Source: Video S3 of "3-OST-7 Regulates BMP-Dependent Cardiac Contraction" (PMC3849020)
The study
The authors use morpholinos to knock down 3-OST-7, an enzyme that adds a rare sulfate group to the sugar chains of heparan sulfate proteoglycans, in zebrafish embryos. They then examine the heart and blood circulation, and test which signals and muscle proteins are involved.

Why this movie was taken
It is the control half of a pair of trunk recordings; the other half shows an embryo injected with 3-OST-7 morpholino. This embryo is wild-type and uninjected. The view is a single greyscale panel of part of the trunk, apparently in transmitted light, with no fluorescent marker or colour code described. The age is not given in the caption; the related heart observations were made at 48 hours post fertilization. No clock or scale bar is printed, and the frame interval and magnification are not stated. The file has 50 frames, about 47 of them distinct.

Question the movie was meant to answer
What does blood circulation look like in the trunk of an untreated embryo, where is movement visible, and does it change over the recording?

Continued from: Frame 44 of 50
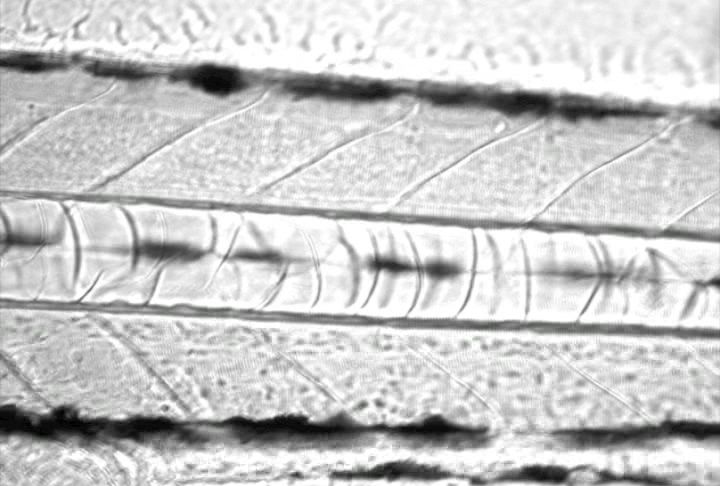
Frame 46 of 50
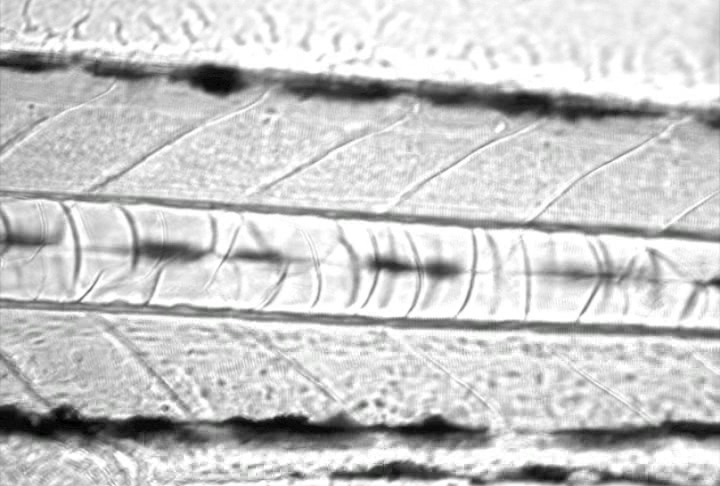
Blood in the dorsal aorta is still mainly in its slow phase, perhaps beginning to speed up. Beneath the notochord, the erythrocytes have softened a little and some are drawn out lengthwise, but most remain separate. Their pattern matches the last one shifted tailward by about a third of a muscle segment, the usual slow-phase step. The band is far from the full smear seen in the four earlier pushes, so a fifth heartbeat cannot be claimed yet.

Repeated fast and slow phases remain well supported; their regularity does not, because widely spaced refreshes may misplace beats.

Small marks have appeared beneath the dorsal pigment in a headward segment and, more faintly, in the next one tailward, and others lie in the vessels farther tailward, so erythrocytes occupy several intersegmental vessels at once. The specks between aorta and ventral pigment hold still, while cells in the vein below the pigment keep rearranging.

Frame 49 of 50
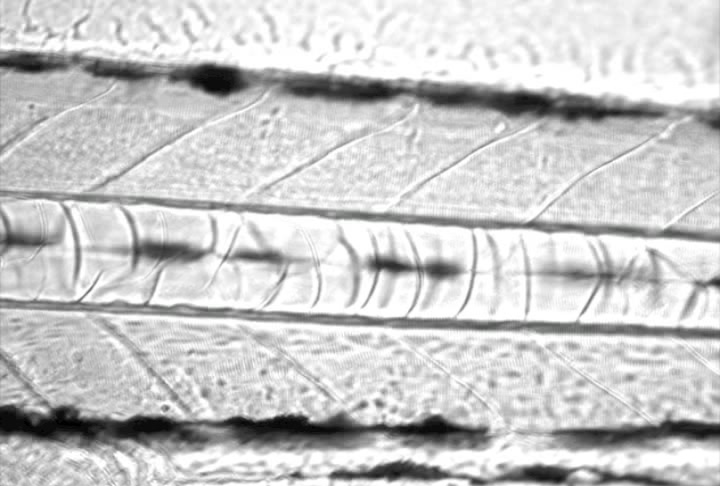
A fifth push from the heart is probably beginning in the trunk, but it is incomplete. Beneath the notochord, more of the erythrocytes are drawn into lengthwise streaks, clearest in the headward part, and the pattern no longer matches the last view at the slow-phase step. Many dark bodies remain, however, and the band is less blurred than in the four earlier smears. The whole picture also changes slightly in sharpness at this last refresh, so the beat is tentative.

Side branches carry blood too: beneath the dorsal pigment, the headward intersegmental marks have rearranged into two or three small bodies in file, and the faint mark one segment tailward has become a longer, steep streak.

The specks between aorta and ventral pigment hold still. Below the pigment, venous cells are again rearranged. Across the recording, aortic flow alternates between fast and slow with no lasting decline, the vein carries blood headward more steadily, and cells pass through every intersegmental vessel in view: a baseline of active, heart-driven circulation.

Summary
The heart drives blood tailward along the dorsal aorta beneath the notochord. Blood returns headward in a vein that, in the tail, lies below the ventral pigment stripe, and it also passes through vessels between the muscle segments. Notochord, myosepta and pigment hold still, so the changes are moving erythrocytes. No clock is printed, so times are frame numbers; the picture refreshes only every two or three frames, giving 20 separate views.

The aortic cells alternate between two states. They blur into pale, lengthwise streaks, probably fast flow after a heartbeat, around frames 6–9, 19–21, 31 and 39–41. They stand apart, in slower flow, around frames 1–4, 11–16, 24–29, 34–36 and 44. In slow phases they advance tailward by about a third of a muscle segment per refresh. A fifth speeding-up may begin at frames 46–49 but is incomplete. One cycle lasts roughly 11 frames, but an even rhythm is not established.

The vein's cells move about as far per refresh, headward, and their sharpness varies only slightly. In the dorsal muscle, all five intersegmental vessels in view carry erythrocytes, visible in nearly every refreshed view. Narrow branches also carry cells between the level of the aorta and the ventral pigment. Most specks between aorta and pigment do not change and are not flowing blood. Flow shows no lasting decline.

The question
The movie answers most of it. In this untreated embryo, circulation is active and pulsatile in the aorta: compare separate cells at frames 16 and 29 with streaks at frames 9 and 39. Movement is visible in the aorta, in the vein below the ventral pigment, in every intersegmental vessel and in small ventral branches and loops. Flow alternates between fast and slow but neither stops nor fades over the recording. Aortic flow is tailward and venous flow headward. Absolute speed and heart rate remain unknown without a frame interval or scale. This control alone says nothing about the effect of 3-OST-7; in the paired morphant recording, a few aortic cells creep tailward and a far smaller part of the picture moves (about 2% against 17%), although magnification may differ.

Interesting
1. The pulse is strong in the aorta and weak in the vein: the contrast of the aortic cells varies by about 27% between views, that of venous cells by about 6%. Other work found the same difference between the aorta and cardinal vein, and between arterial and venous intersegmental vessels [PMC6294260]. Passage through small vessels probably damps the surge. Fairly sure of the difference; the cause is a guess. High-speed velocity traces along artery, branch and vein would test it.

2. Some intersegmental vessels may be draining. Cells in one middle-to-tailward vessel shift ventrally between views more often than chance, and a branch below the aorta farther tailward carries cells stepwise down toward the ventral pigment (for example frames 14–21). In zebrafish about half of these vessels become veins [PMC6294260]. Moderate confidence for the branch, lower for the dorsal vessel. Labelled erythrocytes filmed at a higher frame rate would settle which vessels are arteries.

3. Fast-phase onsets are about 13, 12 and 8 frames apart. The heartbeat could be quickening, but with only four or five views per beat, misplaced onsets are as likely, and slow-phase returns (13, 10, 10) shorten less. Low confidence. Filming heart and trunk together at a known, high frame rate would test it.

